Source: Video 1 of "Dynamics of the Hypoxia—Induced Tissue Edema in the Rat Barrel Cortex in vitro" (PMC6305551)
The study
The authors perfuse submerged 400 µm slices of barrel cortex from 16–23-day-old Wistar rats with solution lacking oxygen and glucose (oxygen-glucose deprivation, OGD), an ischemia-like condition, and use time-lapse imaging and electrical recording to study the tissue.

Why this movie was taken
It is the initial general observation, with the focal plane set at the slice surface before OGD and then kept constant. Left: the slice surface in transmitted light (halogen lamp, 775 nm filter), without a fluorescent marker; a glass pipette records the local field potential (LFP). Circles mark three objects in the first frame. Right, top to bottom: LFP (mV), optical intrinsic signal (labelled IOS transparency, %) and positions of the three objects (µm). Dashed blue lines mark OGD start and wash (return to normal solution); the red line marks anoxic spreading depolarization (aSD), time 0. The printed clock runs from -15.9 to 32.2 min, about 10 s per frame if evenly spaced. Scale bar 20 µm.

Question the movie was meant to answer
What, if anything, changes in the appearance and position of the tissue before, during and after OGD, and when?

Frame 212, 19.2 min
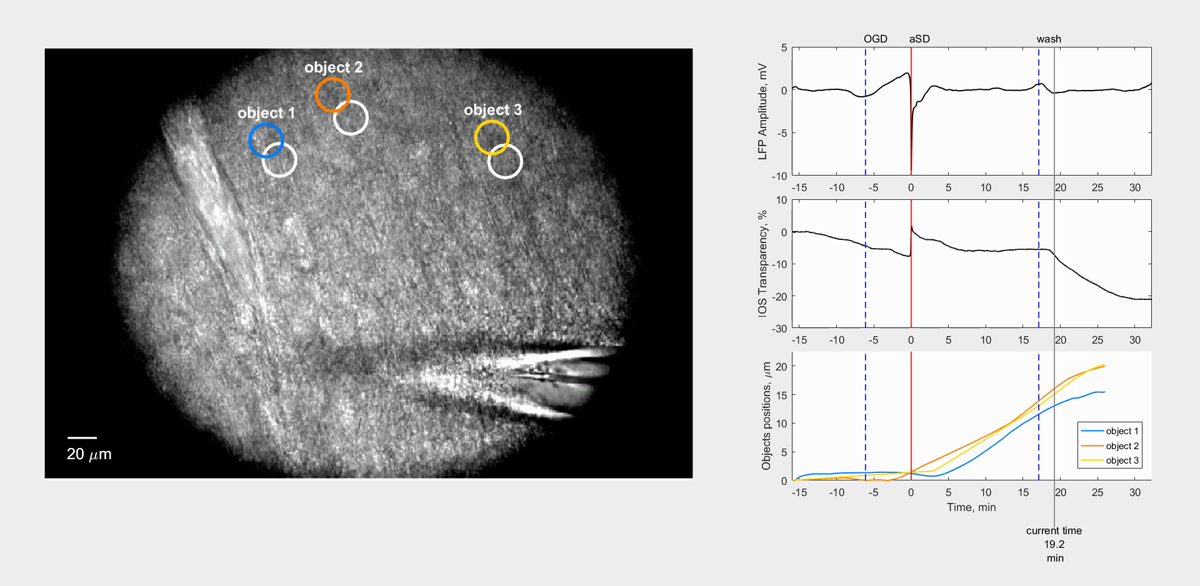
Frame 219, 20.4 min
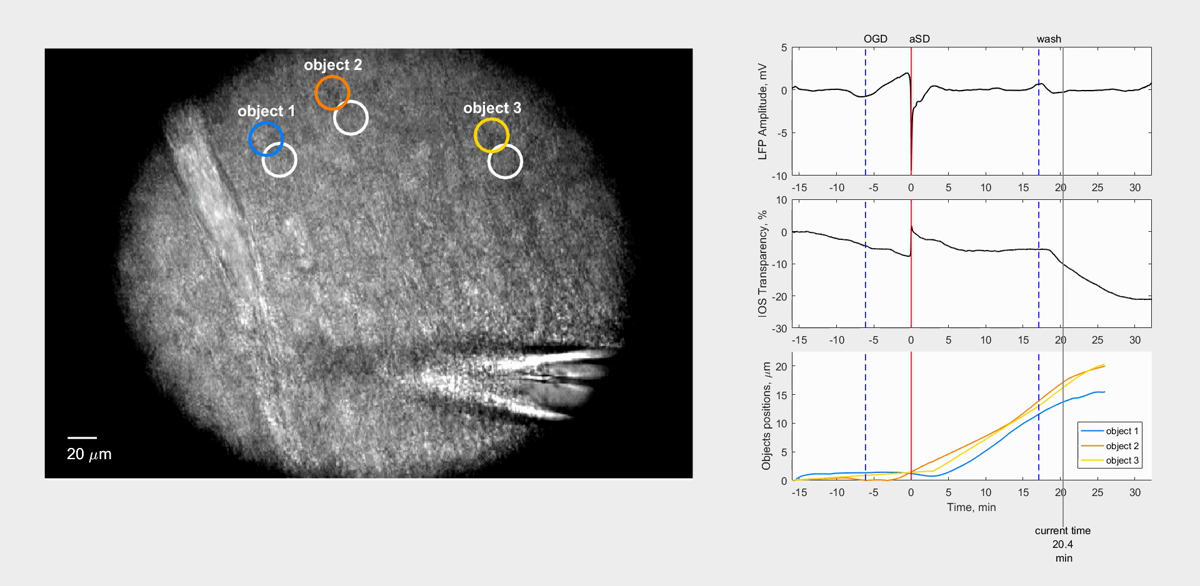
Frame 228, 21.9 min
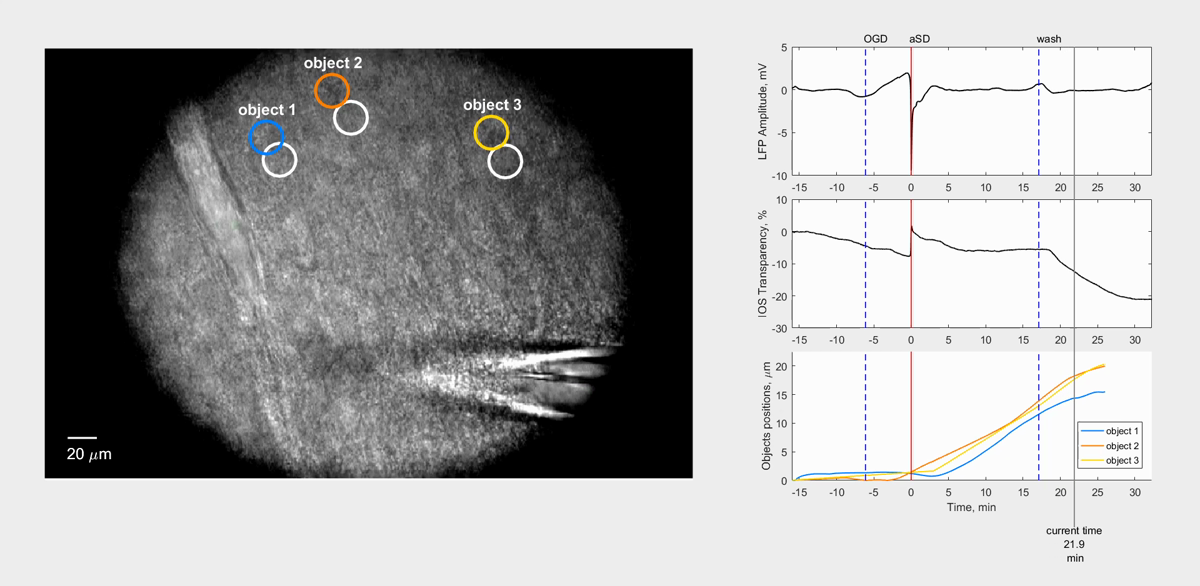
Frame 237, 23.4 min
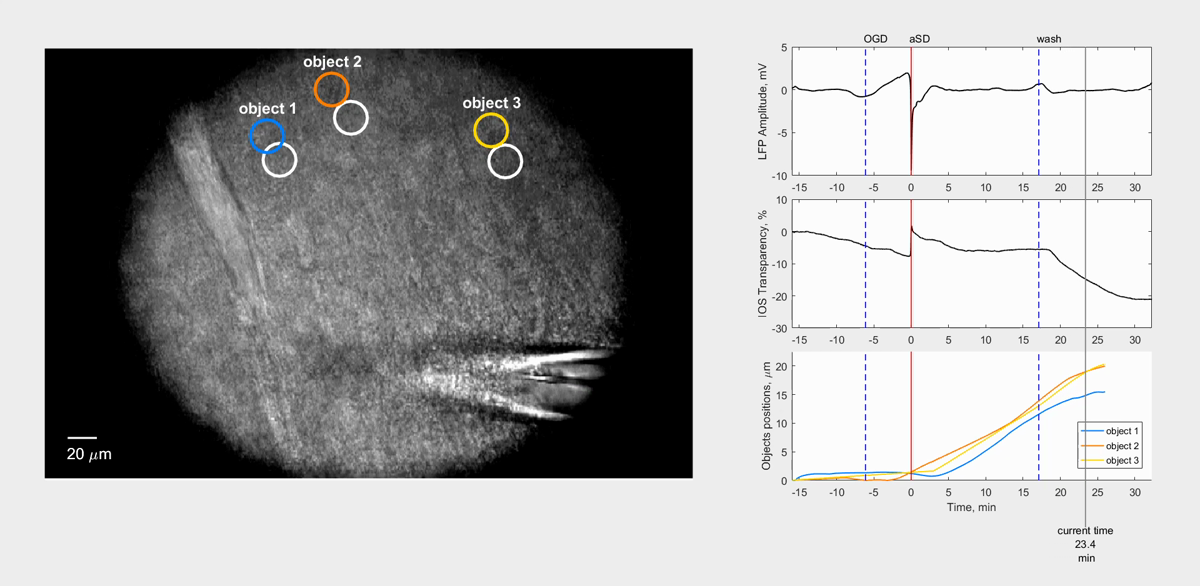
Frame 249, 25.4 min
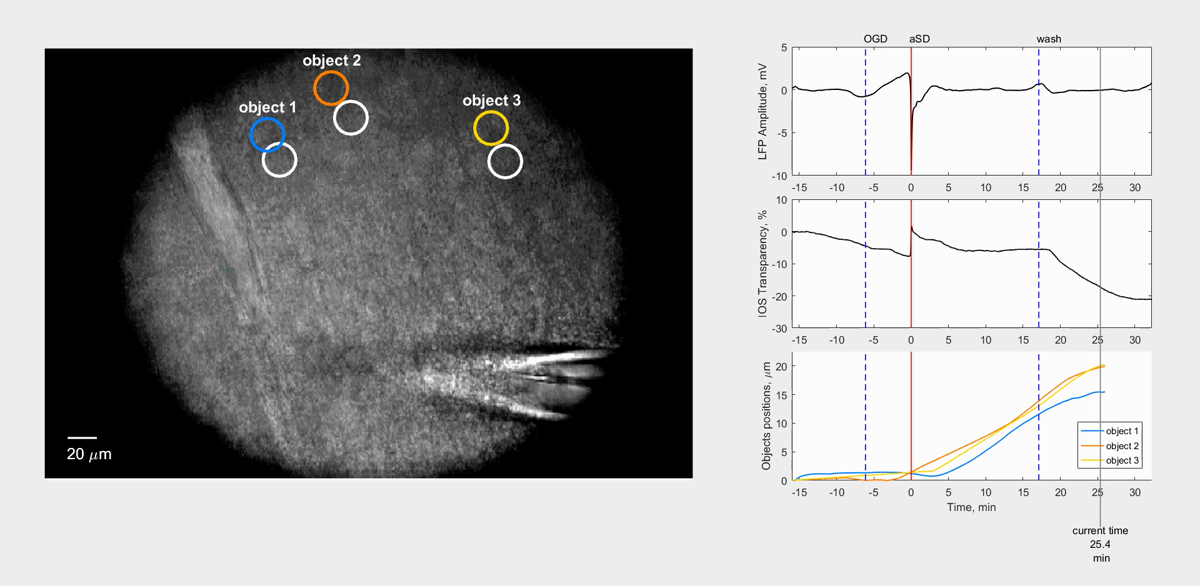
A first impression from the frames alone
The largest loss of transparency follows resupply, while the tissue stops moving without relaxing. Seen: transparency holds near -6% for about 10 min of late OGD. It turns down about 1.5 min after the wash mark and reaches about -21%, levelling near 30 min. Lateral motion slackens from about 19 min and nearly stops by 22-23 min without reversing, so opacity keeps growing in stationary tissue. Known: more light scatter after return to control saline has been reported in other slices (PMC4011844). Inference: resupply may start a scattering process separate from bulk swelling, such as mitochondrial swelling, further dendritic beading or water moving between compartments. It is also possible that OGD duration alone would have produced it.

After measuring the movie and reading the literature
Slice darkens again around oxygen and glucose return
In one brain slice starved of oxygen and glucose, the biggest loss of transmitted light began about a minute after normal solution was switched back on, but whether the switch caused it is untested, and the average of 49 slices shows a larger loss earlier.

No slice in these movies was left unwashed or given a mock switch, so the central claim, that resupply starts the darkening, cannot be tested here. Two parts of the finding also came out against it. The tissue was not stationary, and 'largest loss' holds for Video 1 only.

When cortex loses oxygen and glucose it depolarizes abruptly, becomes briefly more transparent, then swells. In Video 1 (one slice) transparency is flat for about ten minutes of late deprivation, then breaks downward at 18.0-18.1 min, one minute after the wash mark at 17.1, and levels near 30 min about 15 percentage points lower. It starts almost together over the field, while the same tiles resolve the passing depolarization. The absolute '-6%' plateau is insecure: displayed pixels brighten before depolarization while the trace falls, and Fig. 1C has a flat baseline.

Lateral motion slows from about 1.2 um/min on the left to near zero after 26 min, with breakpoints near 22 min and no return. Yet tissue texture between 22 and 31.5 min correlates only 0.43-0.56 after alignment, while the pipette stays at 0.92. Continued vertical movement is the likely reason (inference); the paper's own slices rise until about 25-28 min. Video 2 borders slow but keep expanding.

Video 2, washed at 9.3 min, gives one weak repeat: L2/3, L4 and L5/6 turn down near 12 min after depolarization rather than 18. Against it, one bath region breaks at 12.0 min too, another dims as much as deep cortex and hippocampus, and white matter breaks before wash; bath medians stay flat from 11 to 15 min. Only L2/3 and L4 clearly exceed the bath. Hippocampus depolarizes 3.2 min after layer 4 and turns down with it, but the shared bath break makes that uninformative. After division by the bath, the loss before wash is larger than the loss after it in L2/3 and L4, and the n=49 mean shows the same order by eye. Video 3 is not testable.

The source paper plots the fall in Figs 1C and 6B without discussing it. The nearest published result is a secondary optical change after reoxygenation in hypoxic slices (PMC3430631). PMC4011844 reports scatter following depolarization, not resupply, in the passages read.

Verdict: a real, plotted, uncommented late darkening in one slice, with a weak second case. Timing fits resupply; lamp or bath change, elapsed time and thickening remain open. Slices held at different deprivation lengths, as in PMC7643106, would decide it.

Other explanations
1. Illumination, bath level or temperature change at the switch, about 25%. For: field-wide near-synchronous dimming in Video 1; flicker and bath dimming in Video 2; OIS not normalised to a reference area. Against: slow 12-min course; larger falls in L2/3 (-14%) and L4 (-9 to -10%) than in either bath region; a second fall in the n=49 mean.
2. OGD or aSD age alone (progressive beading and scatter without wash), about 18%. For: in PMC4011844 scatter follows the depolarisation front within minutes under OGD, ouabain or palytoxin. Against: plateau then a sharp break; different aSD-to-downturn delays in two movies (18 and 12 min), n=2.
3. Thickening and vertical movement through the fixed focal plane, about 12% as sole cause, probably contributing. For: height rises to about 25-28 min; texture keeps changing. Against: swelling was fastest while transparency was flat; low-power Video 2 darkens too.

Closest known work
Nearest: PMC3430631 (opened, passages). Same: a secondary optical change develops minutes after reoxygenation ('phase 4'), intensified or irreversible under harsher conditions, with dendritic damage or metabolic processes suggested. Different: hypoxia only, reflectance at 320-680 nm, an intervening recovery, moderate size; that its sign corresponds to less transmittance here is inference. What is left as new: only the case of near-infrared transmittance in submerged barrel cortex after OGD with aSD, with a break about 1 min after wash in one slice.
PMC4011844 (opened, passages): scatter follows the swelling front within minutes; passages read do not tie its start to resupply, so it supports the first reader less than stated.
PMC5736969 (opened, passages): same lab and slice; transmittance rise then decrease, attributed to beading.
PMC7643106 (opened, passages): same lab, OIS with post-aSD OGD of 0-60 min; could settle wash-locking, but passages read do not describe it and figures were not viewable.
PMC8094470 (opened, passages): OGD and hypo-osmotic SD; passages read do not address resupply.

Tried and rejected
Video 3 brightness: a rendered 3D surface with no aSD step at time 0, so its null is uninformative. Two inset ROIs in Video 2 lay on the figure background; redone in checks. Single-break fits of the Video 2 tissue/bath ratio did not find a break near 12 min (most fell at 16.5-17.5 min, upward; L4 failed) because of flicker and later bath dimming. The earlier use of hippocampus versus cortex timing as support is withdrawn, since a bath region breaks at the same time. Fixed-pattern locking as the cause of the motion arrest: vessel and texture windows agree, so unlikely. Saturation was at most about 12% of pixels in one ROI; the display is stretched, so display percentages are not dI/I.

